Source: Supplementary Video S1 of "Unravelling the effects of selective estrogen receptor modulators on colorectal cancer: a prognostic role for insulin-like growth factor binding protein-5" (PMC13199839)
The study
The authors treat human colon cancer cell lines with estrogen or 27-hydroxycholesterol, or silence estrogen receptor beta (ERβ) with siRNA, and test proliferation, migration and signalling.

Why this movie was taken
It is one of two time-lapse videos of a wound healing assay in HCT-116 cells, comparing control and ERβ-knockdown cells. Cells were seeded in silicone inserts and transfected, and the insert was removed after 24 h to leave a gap. The file shows a single panel with no condition label; whether it is control or knockdown is unsure. Imaging is label-free digital holography (HoloMonitor), shown as a tilted surface view. Colour follows the printed scale in µm, from green (-2.8) through dark red to white (18.3). The paper reads green as areas without cells, red as cell areas, and white as dense areas beyond the detection threshold. Recording is stated as 24 hours, in 97 frames (about 15 min apart if evenly spaced); no clock is printed. Scale bar 200 µm.

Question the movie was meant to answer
How do the cells and the gap change over the recording, and does this differ between control and ERβ-silenced cells?

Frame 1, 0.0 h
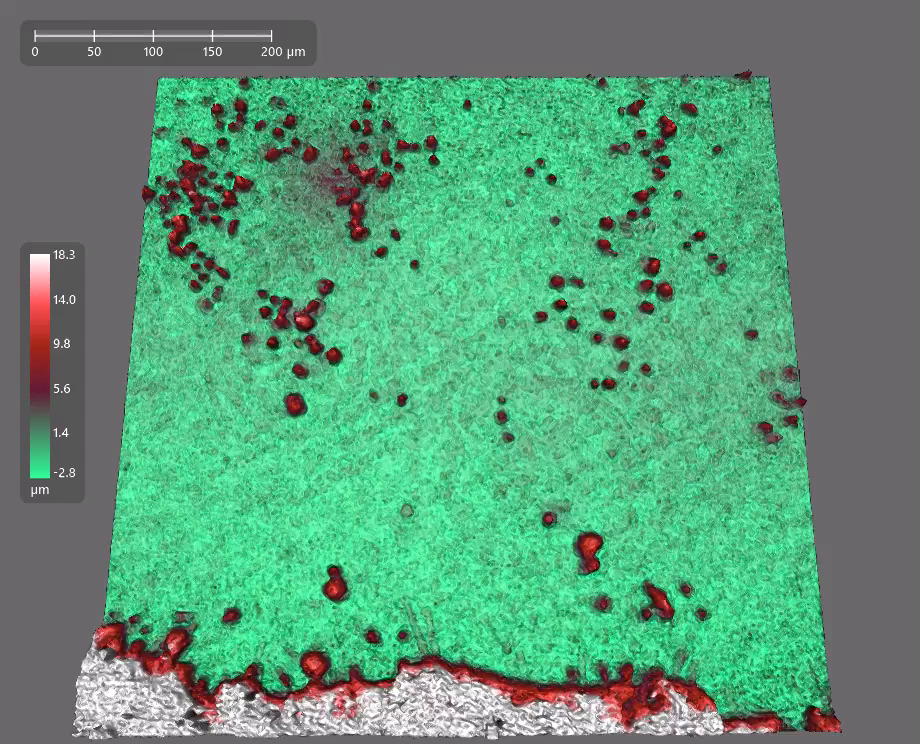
HCT-116 colon cancer cells form an epithelial-like sheet whose edge has just been freed by lifting away a silicone insert. In such sheets, cadherin junctions hold neighbours together, while border cells that lose contact on one side usually polarise, extend Rac- and Arp2/3-driven lamellipodia, grip the substrate through integrins and draw followers behind them. Division adds cells and pressure, so over 24 h closure mixes migration with proliferation. ERβ is generally considered restraining in colon epithelium, so silencing it might change either process; which condition this is remains unknown.

The system is at its starting state. One front of the sheet is in view, and most of the field is bare substrate; the opposite front is not visible. Behind the margin the sheet exceeds the roughly 18 µm measurable limit, suggesting crowded, possibly piled-up cells, though the phase signal is unreliable there. The border itself is a thinner, measurable rim with small bumps and rounded cells, but no broad, flat protrusions, so migration has not obviously begun. Scattered across the gap are compact, rounded bodies, singly and in clusters. Many are about 10 µm wide, small for spread HCT-116 cells, and are probably loosely attached cells, dying cells or fragments; later spreading or movement would show which are viable.

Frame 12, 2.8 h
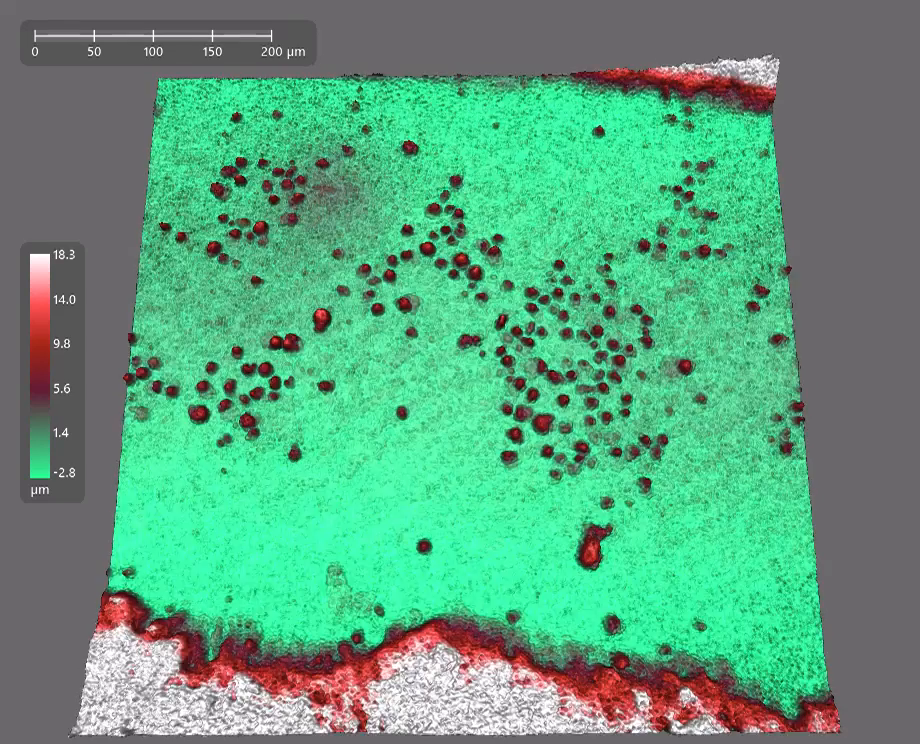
The sheet has begun to migrate into the gap. For the first 1.5 h its border makes no net advance and stays bumpy along part of its length; around 2 h it becomes a smoother, more continuous line. From then a broad, low rim spreads ahead of the thick cells, and by 2.8 h the front has gained roughly 20-25 µm relative to an anchored body ahead of it. Border cells are probably extending lamellipodia and flattening as new integrin adhesions form, while junctions keep them moving together. Patches behind the rim now fall within the measurable range, which suggests thinning as followers are stretched forward, although a shift in phase baseline could contribute. The opposite front now enters at the far corner, so both sides are closing.

Most scattered bodies regroup over long distances between frames, too fast for crawling epithelial cells, so they are probably loose cells or debris carried by medium flow. Two larger bodies near the front stay put: one keeps changing shape, while the other elongates and flattens until barely detectable, probably a viable cell spreading.

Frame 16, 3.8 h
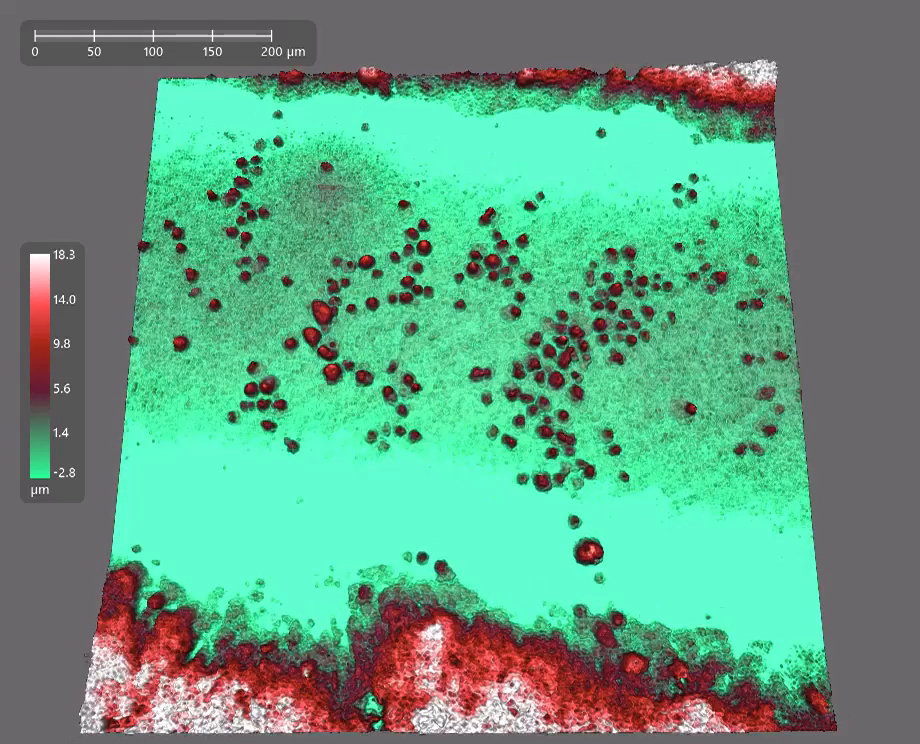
Both fronts are now advancing, and the near one has changed from a smooth line into an uneven margin. Its border cells push thin, ruffled sheets ahead of the thick cell mass, consistent with Rac- and Arp2/3-driven lamellipodia. A broad central lobe leads while a cleft lags beside it, which suggests that some border groups pull harder or adhere better than their neighbours. Small low spots at the cleft base may be openings where the sheet is stretched, or phase errors. The thick border gains about 10 µm at most and reads as falling back at the cleft, so protrusion outpaces the mass. The sudden widening of the thin rim and the thinning behind it at about 3.5 h coincide with a baseline shift, so they overstate the biological change.

The large attached cell ahead of the front retracts its side extension and rounds up without moving: possibly mitotic entry, detachment or failed spreading. The flattened cell nearby stays barely detectable, but by 3.5 h a chain of thin outlines links its place to the lobe, so the front has probably reached and joined it. The small bodies keep drifting, with no sign of spreading.

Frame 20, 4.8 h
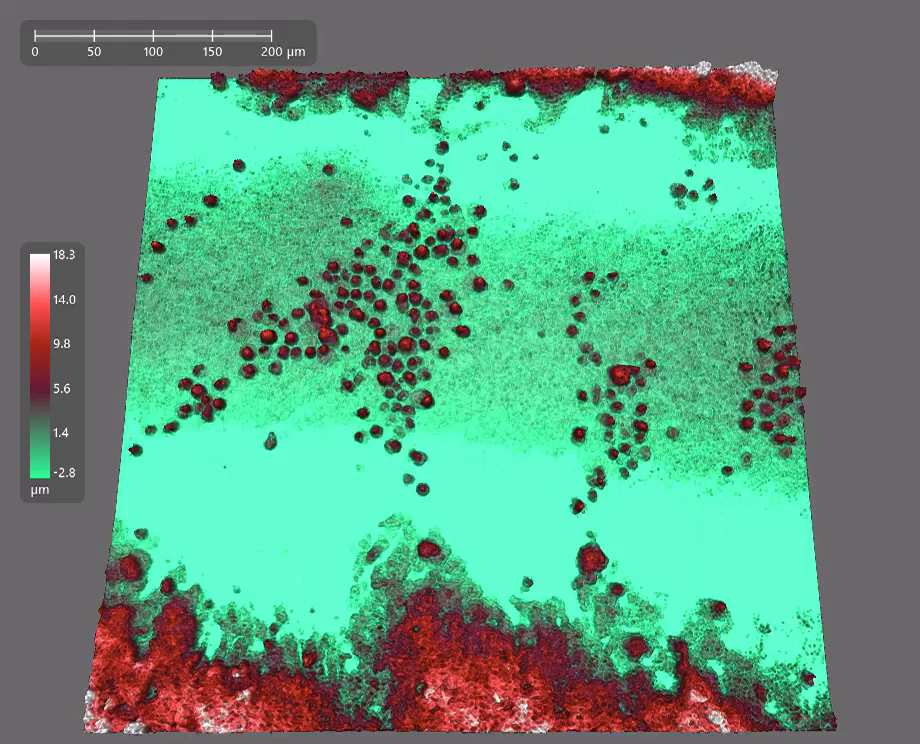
The near front is now moving by protrusion more than by bulk advance. Border cells of the central lobe extend their thin, ragged sheet roughly 40-50 µm, while the thick cell mass behind barely moves. This fits lamellipodia running ahead of the cell bodies, which must later be pulled up by actomyosin contraction. A compact cell on the lobe shifts forward with the sheet, perhaps as part of a leading group. The mass behind loses most of its off-scale areas, consistent with crowded cells flattening and feeding the front, though the baseline changes too. The cleft still lags, but its deep spots fade, so they were not lasting tears. The far front also becomes lobed and moves further into view.

The large rounded cell stays anchored and undivided as the thin margin reaches its side, which weakens detachment; mitosis remains possible. Small bodies keep drifting around one clump in mid-gap that holds its place, probably attached.

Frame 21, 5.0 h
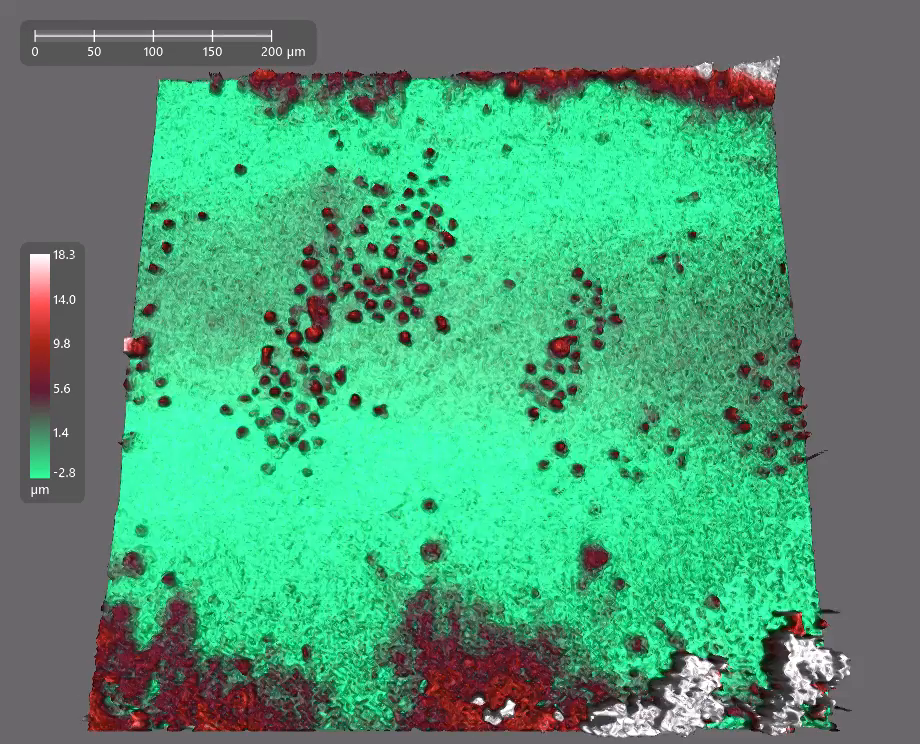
The sheet has probably not changed its behaviour in these 15 minutes. The central lobe, the lagging cleft and the two peaks beside it keep their outlines, and the compact cell on the lobe and the large rounded cell ahead of the front stay anchored and undivided. The ragged lamellipodial margin seems to vanish, but noise across the whole substrate now hides structures that thin, so this is not evidence of retraction. The cell mass reads lower throughout, and jagged off-scale blocks appear at one end of the front. Both are too abrupt, with no matching border movement, to be cells flattening or piling up, and probably reflect phase errors. This weakens my earlier reading of thinning behind the front, which relied on similar height changes.

Small bodies regroup again around the attached mid-gap clump, while a second group shifts tens of µm along with its largest body, as expected for unattached cells or debris carried by medium flow.

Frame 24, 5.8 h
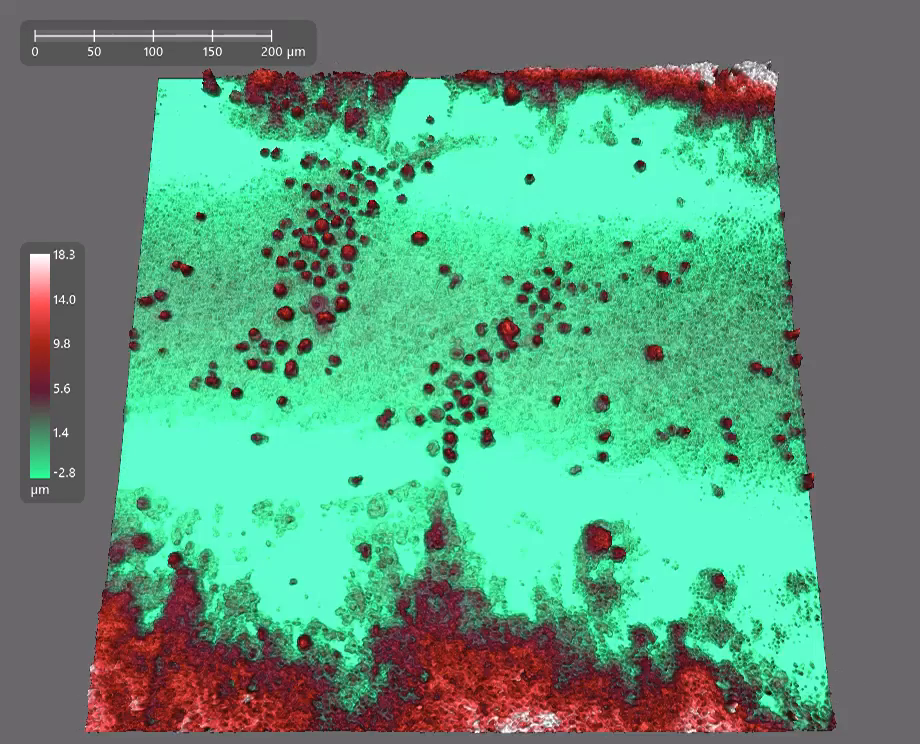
The near front is sending out a broad, very thin sheet well ahead of its thick mass. A faint, fairly straight leading edge slopes away from the central lobe from about 5.2 h, and by 5.8 h it lies roughly 40 µm beyond the compact cell, which now sits within the lobe's peak. Low cell-like outlines lie about as far out ahead of the neighbouring cleft. Border cells are therefore probably extending lamellipodia along much of the front, with a small leader group raised within it, and the cleft marks where thick cells lag rather than where the sheet ends. The far front also carries a low fringe ahead of its thick border. Ragged, thin margins are visible again on both sides, confirming that their disappearance at 5.0 h was masking.

The thick mass itself gains almost nothing over the hour. The off-scale blocks vanish abruptly, exposing ordinary border cells and supporting phase errors.

The large rounded cell remains undivided, now with a thin skirt that suggests attachment or respreading; about two hours of rounding makes ordinary mitosis less likely. The fixed mid-gap clump now carries a low patch, probably an attached cell beginning to spread, while the small bodies around it keep drifting.

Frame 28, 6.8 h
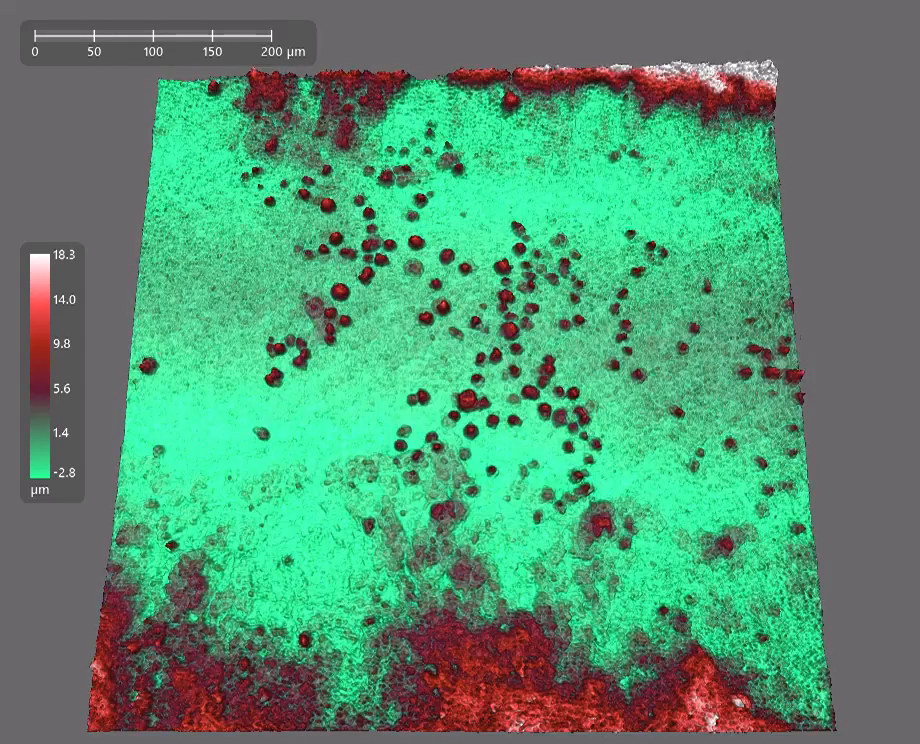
Border cells are carrying a thin, joined sheet into the gap along much of the near front. By 6.5 h a flat lamella with a fairly straight leading edge spans the central projection and continues as a low band of cell-like outlines ahead of the neighbouring cleft; by 6.8 h this edge lies 20-30 µm farther out than at 5.8 h, while the dense mass barely advances. The low fringe of the far front moves forward by a similar amount. The compact cell advances with the near lamella, and the thick peak behind breaks into two raised spots joined by low material. The thinning already shows at 6.5 h, when the substrate signal resembles 5.8 h, so a baseline shift alone does not explain it. The leaders are probably flattening as new integrin adhesions form, with the raised spots marking cell bodies.

The large rounded cell ahead of the thick mass lowers and widens its skirt without visible division, which favours respreading over detachment. A neighbouring attached cell also spreads and shifts forward. The fixed mid-gap clump now includes a low, broad patch roughly 20-30 µm across, so at least one attached cell there has probably spread; the small bodies drift past it without spreading.

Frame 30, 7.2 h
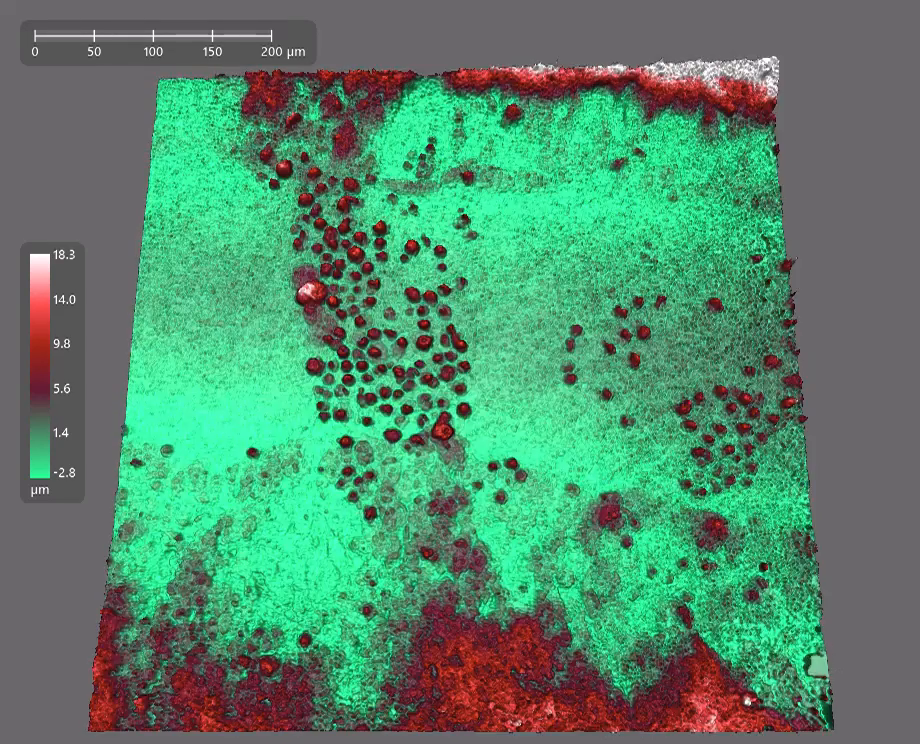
The near thin sheet keeps advancing while its central leader group draws up its cell bodies. Its leading edge gains roughly 10 µm in 30 minutes, both beside the leaders and ahead of the cleft, which matches its pace over the previous hour. The raised leader cell bodies creep forward by a similar amount, while a compact body anchored near the lagging cleft holds its place, so this small shift is probably real migration. The dense mass hardly moves. This fits slow contractile pulling of cell bodies onto lamellae already laid down. The smaller lobe across the cleft also lowers and blurs, probably as its cells spread. The two attached cells near the margin remain low and undivided and shift slightly forward. The far front now shows a narrow, curved thin edge roughly 80-90 µm ahead of its thick border, so its flat cells also lead the mass.

The small bodies gather within 30 minutes into a dense column, and a second group appears to one side, too fast for crawling. A tall body or clump drifts roughly 70 µm to the fixed mid-gap clump, while another reaches the leader sheet's edge by 7.0 h and stays; both may be caught there, but adhesion is unproven.

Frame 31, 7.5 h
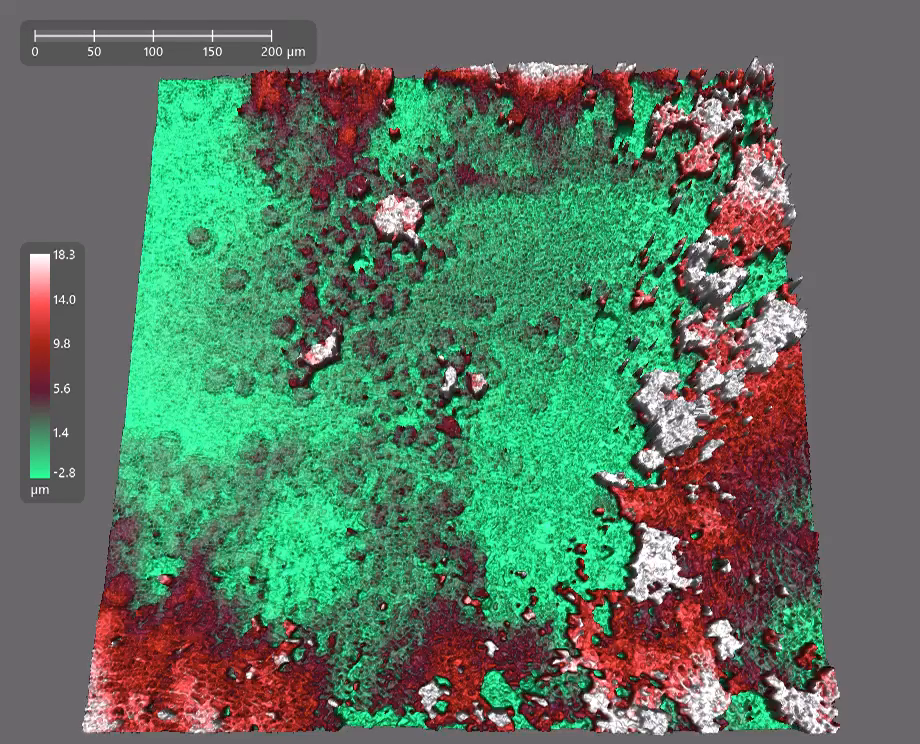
The sheet probably keeps its slow course, and no new migration can be read from this interval. Tall, jagged ground suddenly fills one flank of the gap between the two fronts, roughly 100-200 µm across, within about 15 minutes. Crawling or dividing epithelial cells cannot cover that distance so fast, and the sharp-edged steps, like those at 5.0 h, fit phase errors. A detached clump drifting over the area is a weaker alternative; lasting cell borders there would be needed to support it.

The leader group's thin sheet and the smaller lobe across the cleft remain recognisable, so they have probably not retracted. The apparent sinking of the dense mass behind the leaders, and its rise farther along the front, are not reliable thinning or crowding. The small bodies now look like faint, wider discs, but all at once, which suggests defocus rather than adhesion and spreading. Several tall clumps appear among them, perhaps aggregated loose cells or further errors.

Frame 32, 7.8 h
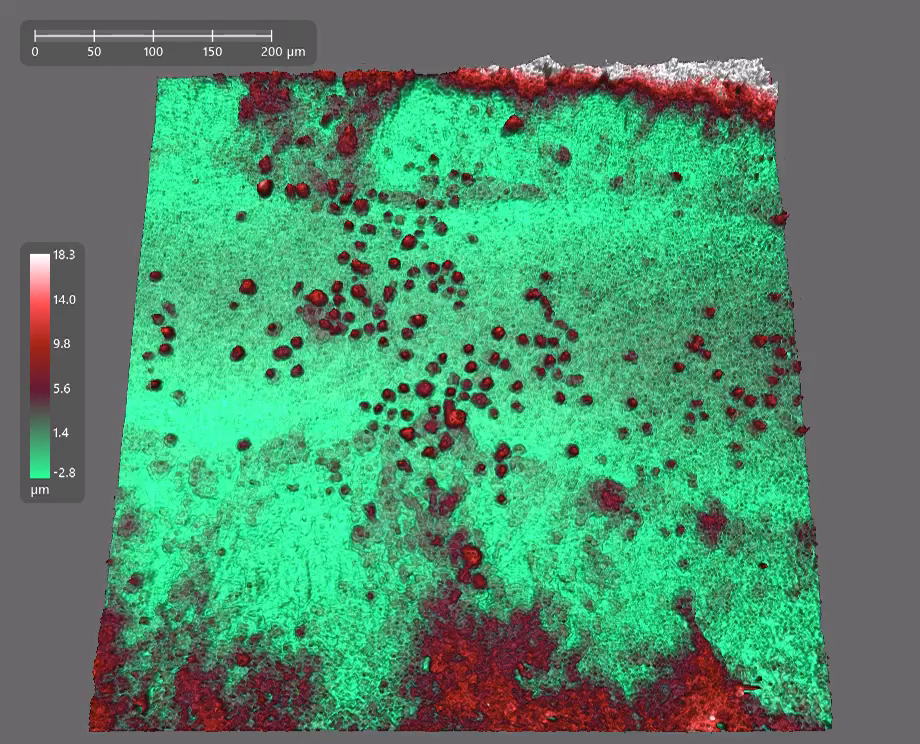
The near thin sheet has kept advancing, and the upheaval at 7.5 h was not biological. Its leading edge lies roughly 10-15 µm beyond its 7.2 h position at the centre and on the flank, a steady pace for protrusion-led migration. The tall ground between the fronts is gone within 15 minutes, leaving bare substrate with scattered round bodies and no cell borders. Cells could not have retracted or died that fast without trace, so phase errors are now strongly favoured over a drifting clump.

The central leader group keeps its raised cell bodies ahead of the thick mass, with faint, low material around them that is probably flattened lamella. The neighbouring lobe ends in a narrow point, and two low, broad cells remain ahead of it near the thin margin, probably the attached cells followed earlier. The far front keeps its curved thin edge, now slightly farther into the gap, ahead of a continuous thick border. The lower readings across the near mass are not reliable thinning.

The small bodies are compact again and redistributed across the gap, which supports defocus at 7.5 h and continued drift without spreading.

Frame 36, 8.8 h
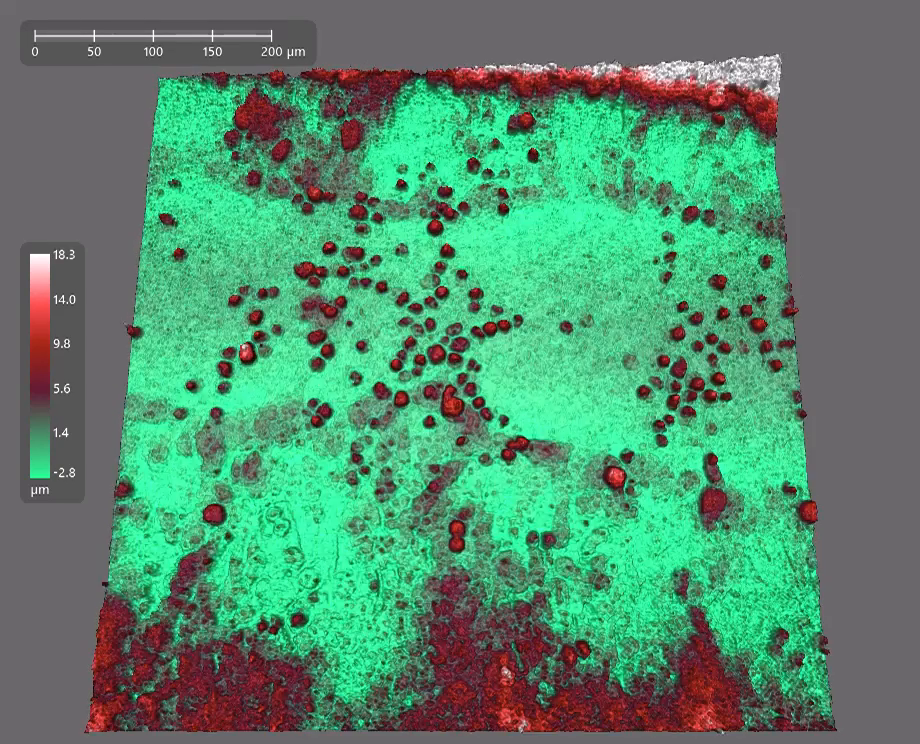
The near sheet is extending a continuous thin margin into the gap. Its low, faint edge runs on both sides of the leader group and gains roughly 25-30 µm in the hour, while the thick mass hardly advances. Rounded outlines behind this edge suggest very flat cells or overlapping lamellae, so the thick border badly underestimates how far the sheet has come. A similar low band ahead of the far front also moves inward. The hooked clump at the near margin keeps its shape and is carried forward with the sheet's edge, supporting attachment.

Some flattened cells round up. One attached cell ahead of the thick border stays broad until 8.5 h, then becomes tall and compact by 8.8 h, consistent with mitotic entry, though detachment remains possible. Near the leaders, a tall round body at 8.5 h is replaced by two similar round bodies, possibly daughters, although two bodies already lay nearby at 7.8 h. The small mid-gap bodies keep drifting.

